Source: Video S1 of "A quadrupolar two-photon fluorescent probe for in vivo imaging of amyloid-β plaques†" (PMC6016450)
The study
The authors make small fluorescent dyes designed to label amyloid-β plaques, and test one of them, QAD1, in solution, in brain slices and in living 5XFAD mice, a transgenic Alzheimer's model that forms plaques in the brain.

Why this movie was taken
It is the live test of QAD1 after injection. An anaesthetised 5XFAD mouse with a cranial window over the cortex received QAD1 intravenously (about 10 mg/kg) just before two-photon imaging at 780 nm. Green is QAD1 fluorescence; there is no separate marker for vessels or plaques. The paper identifies the vessels in the initial images as cortical blood vessels. Single panel; the clock (h:min:s) runs from 0 to about 2 h 28 min. A scale bar is drawn but its length is not printed (50 µm in the related still figure). Whether each frame is one plane or a projection is not stated.

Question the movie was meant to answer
Where is the QAD1 signal in the cortex after injection, and does its distribution or brightness change over time?

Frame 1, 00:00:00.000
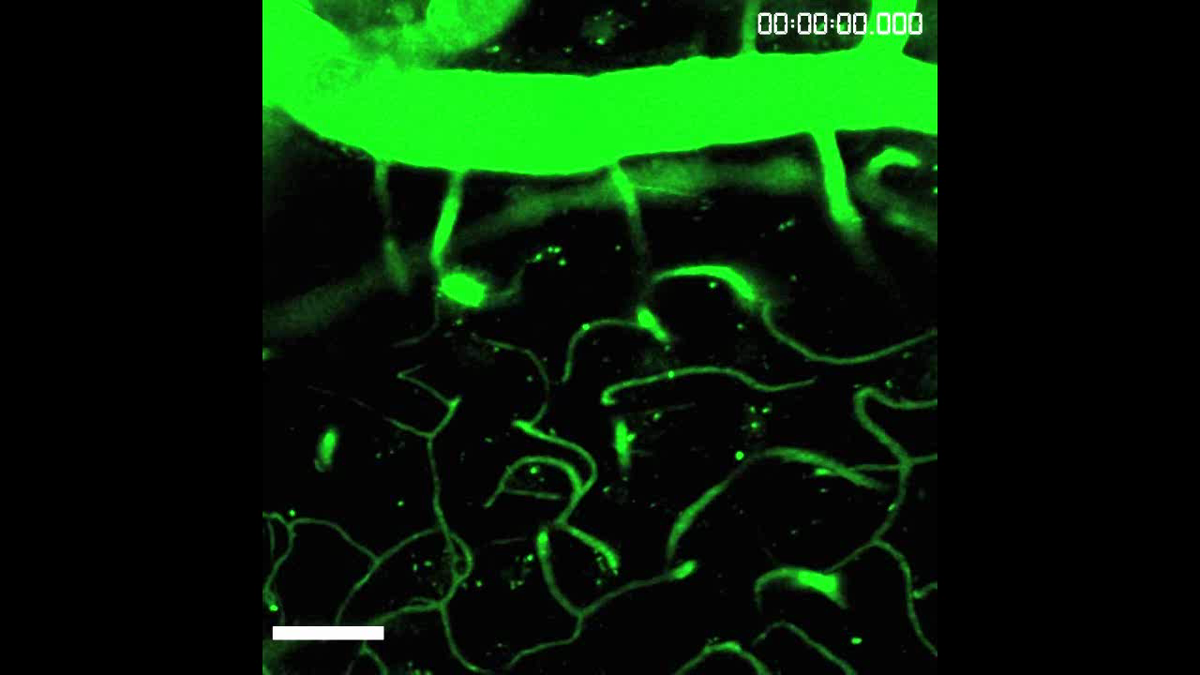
Plasma in the cortical vessels is carrying freshly injected QAD1, and the dye is still largely confined to the blood. A broad surface vessel, probably a pial venule given its width and many side branches, joins narrower vessels, and a winding capillary network supplies the tissue beyond. Small bright stubs are probably vessels turning out of the imaged depth, but one saturated, rounded stub about 16 µm long below a side branch is wider than the vessels around it and could instead be a dye-loaded cell or clump. A wide, dimmer vessel passes beneath or beside the main one, and its faintness may reflect depth rather than less dye.

Endothelial tight junctions normally keep most solutes out of the brain, with astrocyte endfeet and pericytes supporting the barrier. A small, lipophilic dye can cross endothelial membranes, diffuse through the tissue and bind the β-sheet fibrils of amyloid, while blood levels fall through clearance and uptake elsewhere. The experiment asks whether QAD1 makes this transfer.

For now, the tissue between capillaries is nearly dark, and sharp vessel edges argue against gross leakage. No convincing plaque stands out. Small puncta, some clustered, already dot the parenchyma; they could be lipofuscin autofluorescence in cells, or early dye uptake or binding, and no pre-injection frame separates these. The main vessel's signal is saturated, so an early fall in its dye could go unseen.

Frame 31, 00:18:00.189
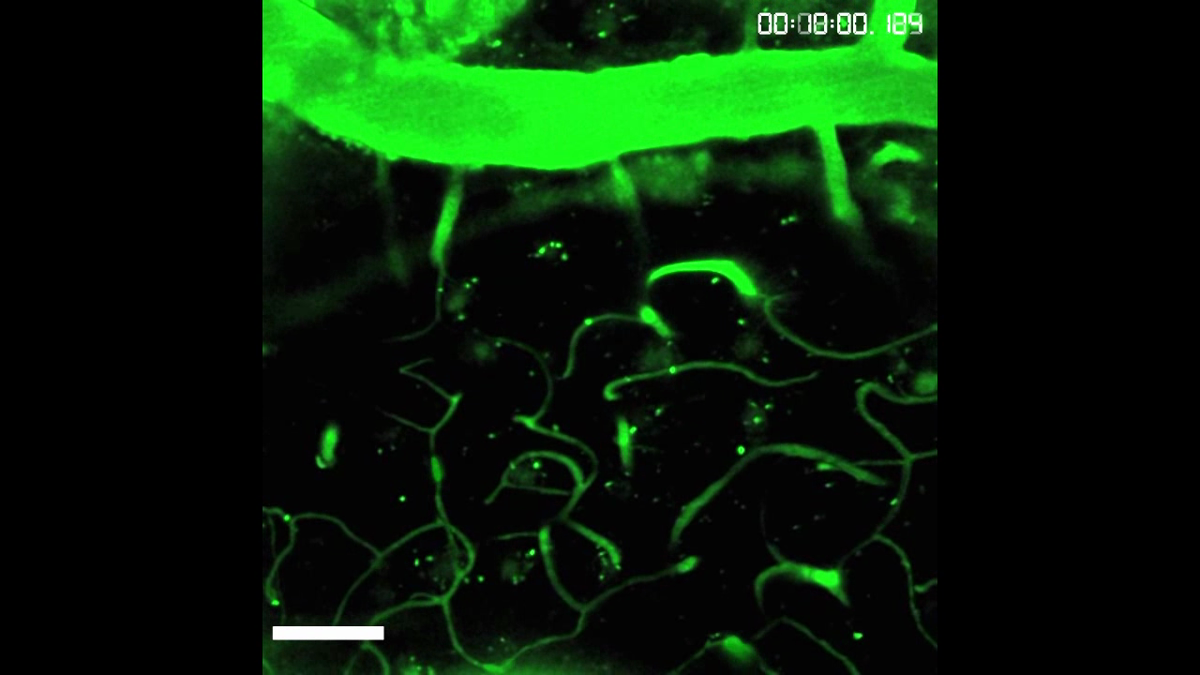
QAD1 is leaving the circulation and beginning to collect in the tissue within these first 9 minutes. Patches of the large surface vessel drop out of saturation from about 4 minutes and spread, the dim vessel beside it fades, and the unsaturated capillaries dim by roughly a fifth, as expected if clearance and tissue uptake lower plasma dye. Fixed puncta hold their brightness, so general dimming of the image is unlikely.

Meanwhile, faint rounded bodies, roughly cell-sized, emerge between capillaries from about 5 minutes, several beside puncta that keep their places. Cells taking up QAD1 around lipofuscin-like granules or early amyloid binding would both explain this. None looks like a definite dense plaque, and the remaining tissue stays dark, so there is no sign of gross leakage.

The vessels also carry compact, dye-rich bodies, possibly leukocytes. The saturated stub below one side branch is gone by 2 minutes while the branch stays filled, so a transient occupant is likelier than a turning vessel. A bead in another branch moves about 13 µm toward the main vessel between 2 and 3 minutes, then is gone, and a bulge fills one capillary at 8 and 9 minutes. An arching vessel is saturated at 3 minutes, dim at 4 and saturated again by 7, so its contents change faster than plasma clearance would allow.

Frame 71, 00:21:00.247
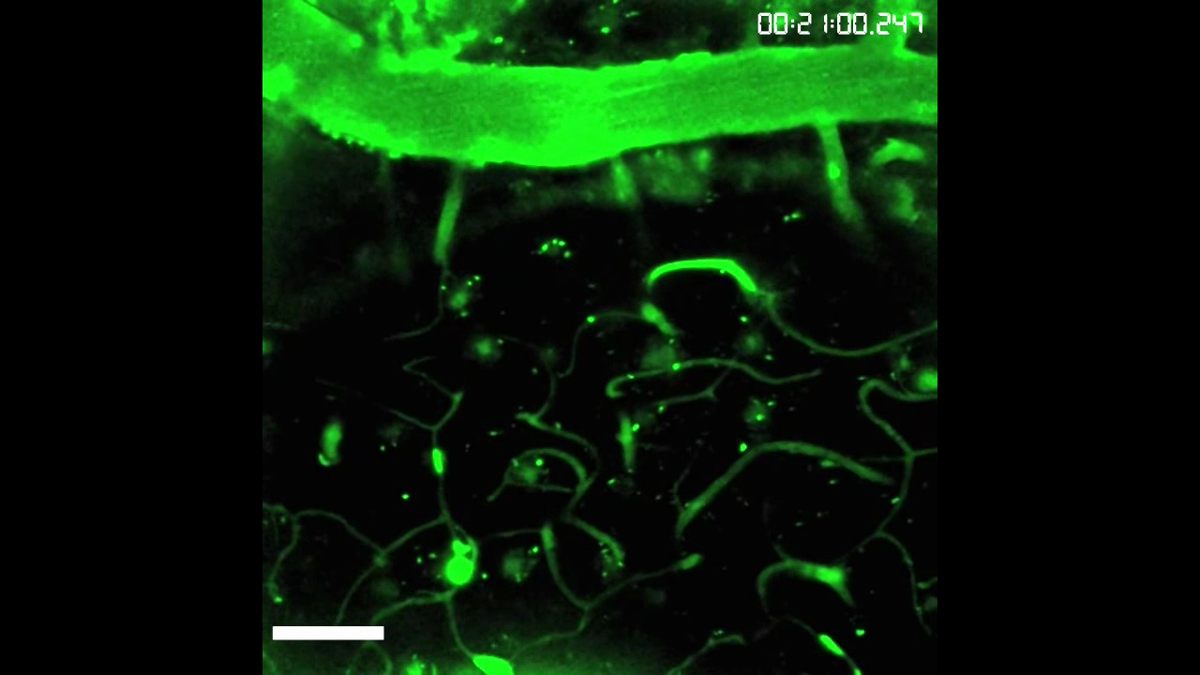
QAD1 keeps moving out of the blood into brain tissue over these 12 minutes. The main vessel falls further out of saturation and capillaries lose about another fifth of their signal, while several rounded bodies between them roughly double in brightness. A steady rise in the bodies during a steady fall in the vessels weakens a focus shift as the sole cause. Uptake into cells still fits these soft bodies with puncta, though early amyloid binding remains possible.

Cells in the blood have probably taken up dye too. Two bright round bodies climb a side branch in succession toward the main vessel, the first from 11 to 16 minutes and the second from 16 to 21, at roughly 3–6 µm per minute. Leukocytes crawling along a venule wall would fit, since flow would sweep free cells past far faster. A bulge in one capillary comes and goes, absent at 10 to 12 minutes, present at 14 to 15 and again at 21, as passing cells would.

Between 20 and 21 minutes, a saturated body appears at a capillary junction, too abruptly for plaque binding; an arriving leukocyte or a perivascular cell entering focus could explain it. The arching vessel stays saturated throughout while its neighbours dim, which suggests a trapped, dye-rich column or cell.

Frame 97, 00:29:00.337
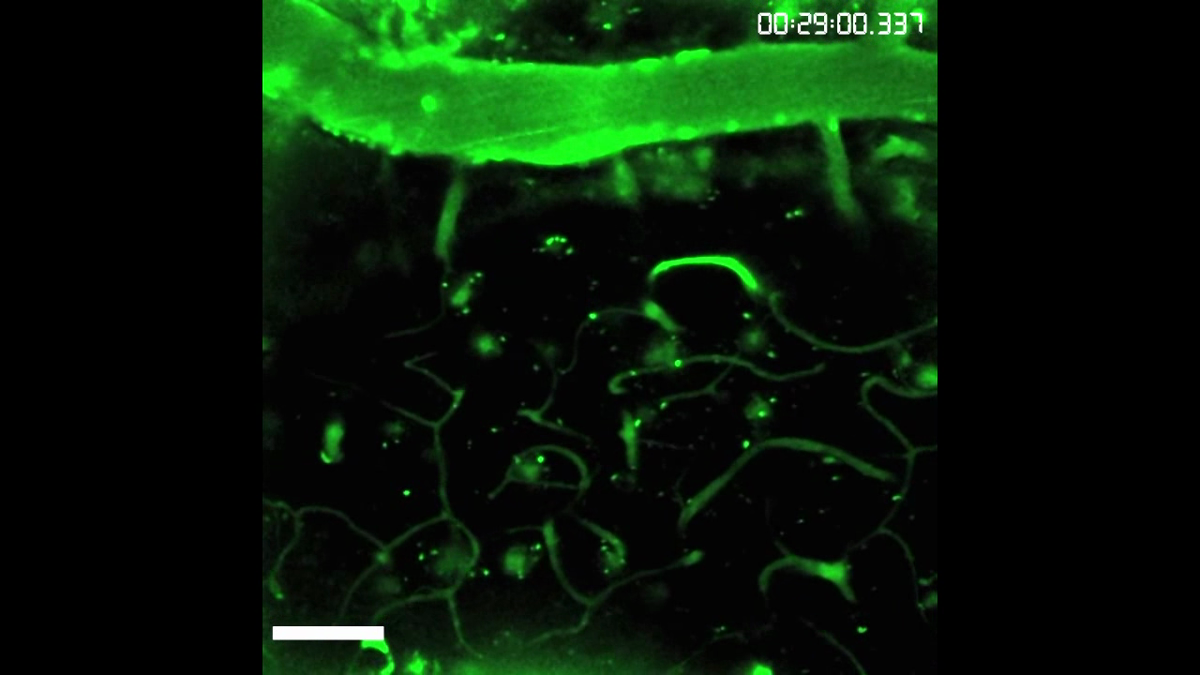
Dye-loaded cells are moving slowly through the cortical vessels, most likely leukocytes. The body in the side branch creeps steadily toward the main vessel and reaches its mouth by 29 minutes, roughly 20 µm in 8 minutes if the bar is 50 µm. That is far slower than blood flow, so adhesion and crawling fit best. Other rounded bodies come and go on the main vessel's wall, and a bulge shifts along the arching vessel.

The large body at a capillary junction stays about seven minutes, lengthens along the capillary at 27 minutes, shrinks to a small wedge at 28 and is gone by 29, leaving the capillary still filled and a soft body with puncta beside it. A leukocyte that lodged and squeezed free is more likely than a resident perivascular cell, and this rules against plaque binding there.

The main vessel loses more saturation and capillaries dim by about another fifth, consistent with falling plasma dye, while most tissue bodies brighten by a further 10–30%. Transfer from blood to tissue is therefore still under way. No dense plaque is certain and no gross leak appears. The arch stays bright, perhaps through stalled plasma or wall-bound dye.

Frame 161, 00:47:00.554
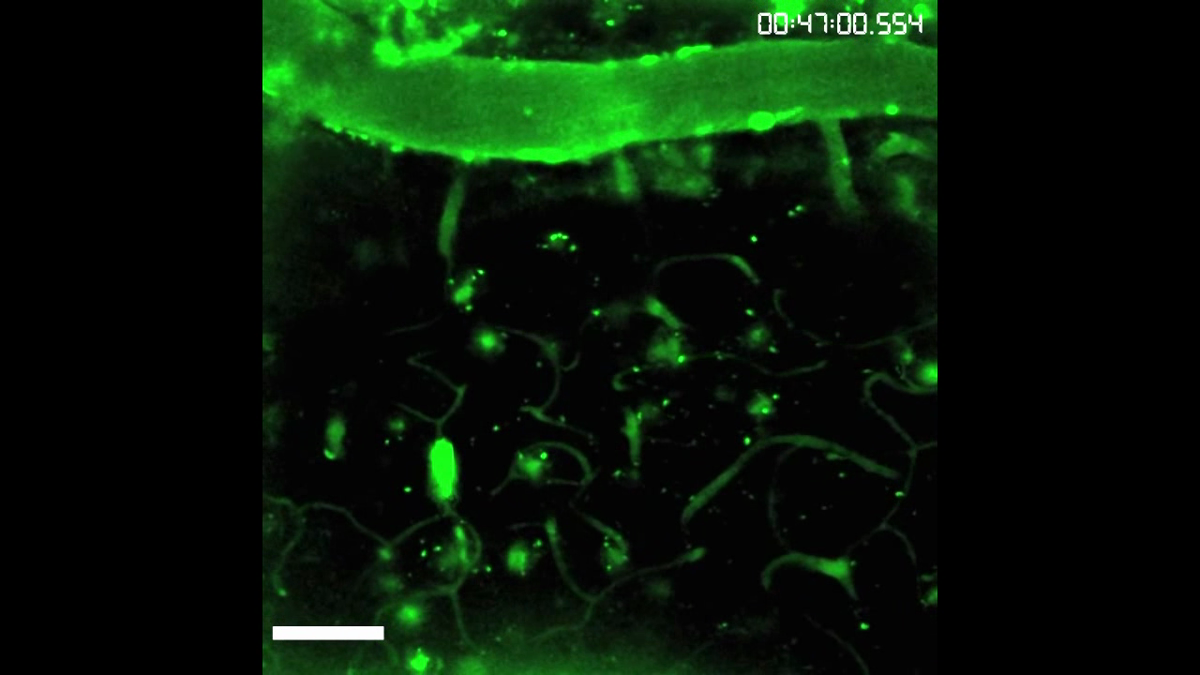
QAD1-loaded cells or clumps keep passing through the capillary bed, lodging and then clearing. The arching vessel, saturated since 7 minutes, loses its intense signal between 31 and 32 minutes but stays dimly filled, so my earlier suggestion of wall-bound dye now looks unlikely; a stretched, dye-loaded cell or a long-stalled bright column that suddenly cleared fits better. Bright streaks in other capillaries at 35 and 38 minutes are short-lived. A round body about 14 µm across sits still inside the main venule at 41 and 42 minutes and is gone by 44, most likely an adherent cell. By 47 minutes a saturated, elongated body fills a capillary that was clear at 45. It is roughly 25–30 µm long and wider than the vessel's usual outline, so it may be a squeezed leukocyte, a cell cluster or a dye-rich aggregate, with glare exaggerating its size.

Plasma dye is still falling, since the main vessel's interior and the capillaries both dim by about a fifth. Meanwhile most fixed bodies brighten clearly, several by a third or more, and some now show a compact bright centre with a dimmer halo. Small amyloid plaques gathering dye would look like this, but so would dye-retaining cells. Some capillary segments appear or fade, through altered flow or slight depth drift. No gross leak appears.

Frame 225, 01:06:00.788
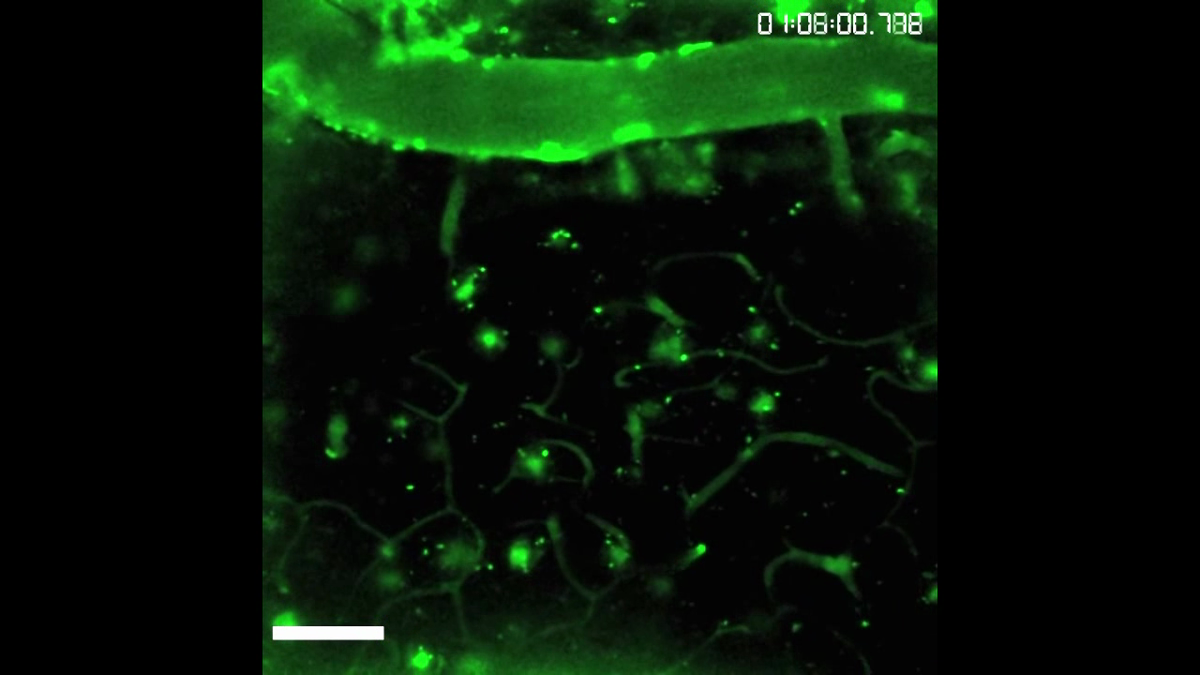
Dye-loaded cells, most likely leukocytes, are still moving through the cortex. The saturated body in the capillary rounds up at 48 minutes with a bright tail trailing along the vessel beyond it and is gone by 49, leaving the vessel thin, continuous and still filled. It was therefore a temporary occupant, a squeezed cell or loose clump that stayed only two or three minutes, and left no visible leak. A round body on another capillary at 50 minutes is equally brief.

Near the lower capillaries, a bright rounded body that had kept close to one spot until 50 minutes travels about 40 µm by 57 minutes, then slows. It can be followed at nearly every minute, and roughly 5–6 µm per minute suits a crawling leukocyte. A second, dimmer body beside it at 54 minutes fades in place. No clear vessel follows the path, leaving an out-of-focus vessel or tissue migration possible. Bodies along the main venule's wall also rearrange.

The fixed bodies with puncta keep their places and most still brighten by 10–25%, so tissue uptake is slowing but has not stopped. Plasma dye also keeps declining, by about a sixth in the venule and in capillaries. Some capillary segments fade as others sharpen, probably through slight depth drift, which may also explain new faint bodies. The compact bodies fit small plaques or retaining cells, and nothing here separates them.

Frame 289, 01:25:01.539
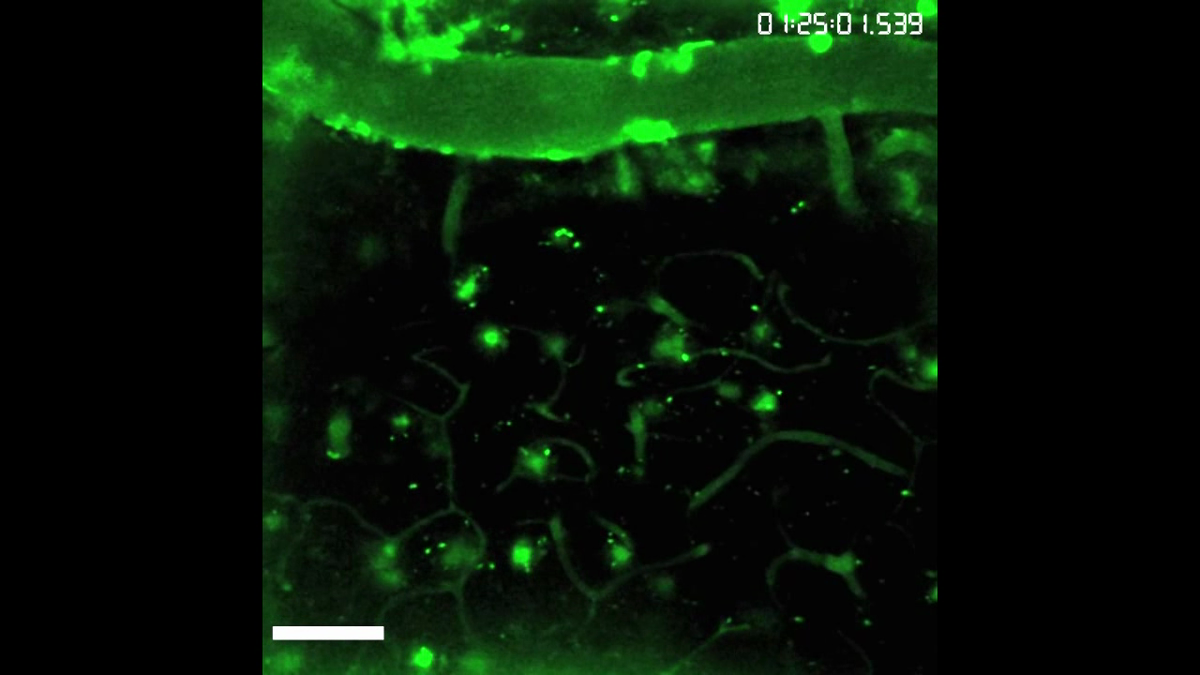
A dye-loaded cell, most likely a leukocyte, crawls across the main venule's inner surface through most of this interval. It enters along the lower wall, passes the right side branch, reaches the upper wall by about 1 h 15, then turns and descends to the lower wall beside another side branch by 1 h 24. It can be followed at almost every minute between 1 h 07 and 1 h 24, covering about 120 µm at roughly 7 µm per minute. By 1 h 25 it has met a smaller adherent body, so the large lower-wall cluster is at least partly this traveller. A straight-flowing cell could not make that turn, so adhesion and active migration fit best. In other venules, patrolling monocytes meander like this (PMC5742122), but the movie does not identify the cell. Other bodies gather on the upper wall from 1 h 20. A bright patch above the venule stays put, so meningeal macrophages, other fixed tissue or vascular amyloid remain possible for it.

The crawling body beside the lower capillaries creeps to the edge of the field and is out of view by 1 h 11.

Plasma and capillaries dim by only about a tenth, and most fixed bodies gain little more, consistent with retained dye; stability alone cannot separate cellular uptake from amyloid binding. One blank minute at 1 h 19 interrupts the record, with the same structures present on both sides. A fine capillary link appears, fades and returns, probably through slight depth shifts.

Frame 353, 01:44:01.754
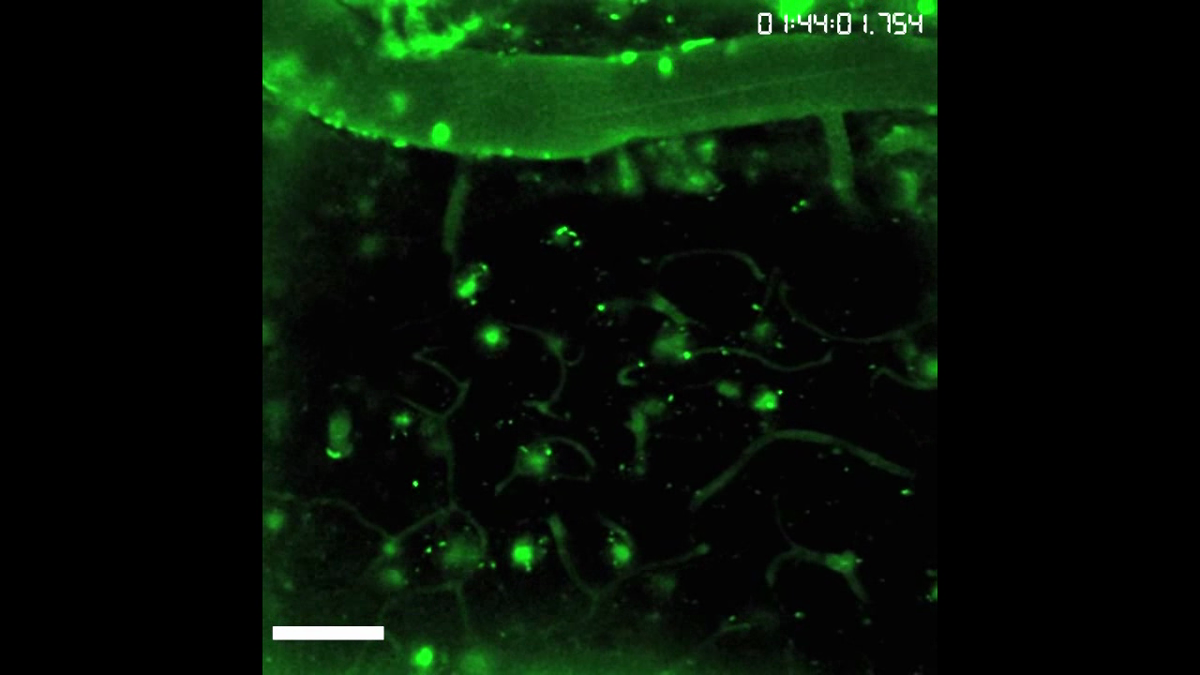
Dye-loaded cells, most likely leukocytes, are crawling over the main venule's inner surface. The large body or cluster that reached the lower wall now moves along it at every sampled time, covering about 95 µm in 19 minutes if the bar is 50 µm. It slows from roughly 7–8 µm per minute to near rest, passes the mouth of another side branch, and shrinks from a long or paired shape to a round one about 8 µm across, perhaps after a companion detached.

A smaller body follows a zigzag. It comes away from the upper wall, heads toward the lower one until 1 h 36, then turns and reaches the upper wall by 1 h 43, at roughly 3–4 µm per minute. Flow would sweep both bodies along the vessel far faster and would not reverse one across it, so adhesion and active migration fit best; selectins and integrins mediate this in other venules. Patrolling monocytes show such meandering elsewhere (PMC5742122), and would suit this track, but cell type is a guess.

The fixed bodies with puncta hold position and mostly brightness, so tissue QAD1 is near plateau, with cellular uptake and amyloid binding still unresolved. Plasma in the venule and capillaries falls by about another tenth, and no gross leak appears.

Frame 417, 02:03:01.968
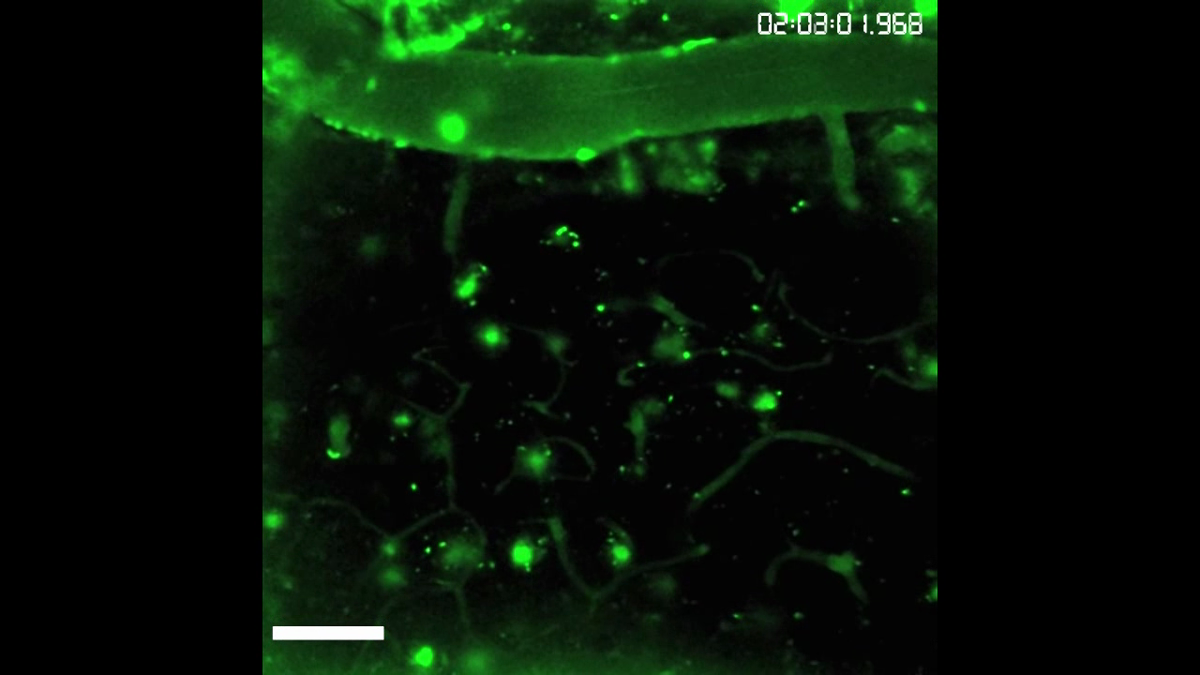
Dye-loaded cells, most likely leukocytes, are crawling along the main venule, and several now move the same way. The body that had nearly come to rest on the lower wall was only pausing. It creeps onward in its original direction and away from the wall's visible edge, covering about 40 µm in 19 minutes (roughly 2 µm per minute), then looks smaller and dimmer, probably as it rounds the curved wall out of focus. The small zigzagging body leaves the upper wall again, crosses the venule and is on the lower wall by 1 h 53, then slides about 18 µm in the same heading before slowing. Repeated crossing and then creeping along the wall resembles patrolling more than passive rolling. A larger body on the upper wall takes the same heading at about 3 µm per minute. Shear or adhesive cues could set this shared direction, but flow direction is not visible.

The upper-wall body is gone by 2 h 02, when a round one about 13 µm across stands near the lower wall, perhaps a new arrival.

Small beads along the lower wall stay fixed, so perivascular cells or wall amyloid remain possible there. Most fixed tissue bodies hold steady and one or two still brighten, while plasma and capillaries dim a little more, consistent with retained QAD1. No leak appears.

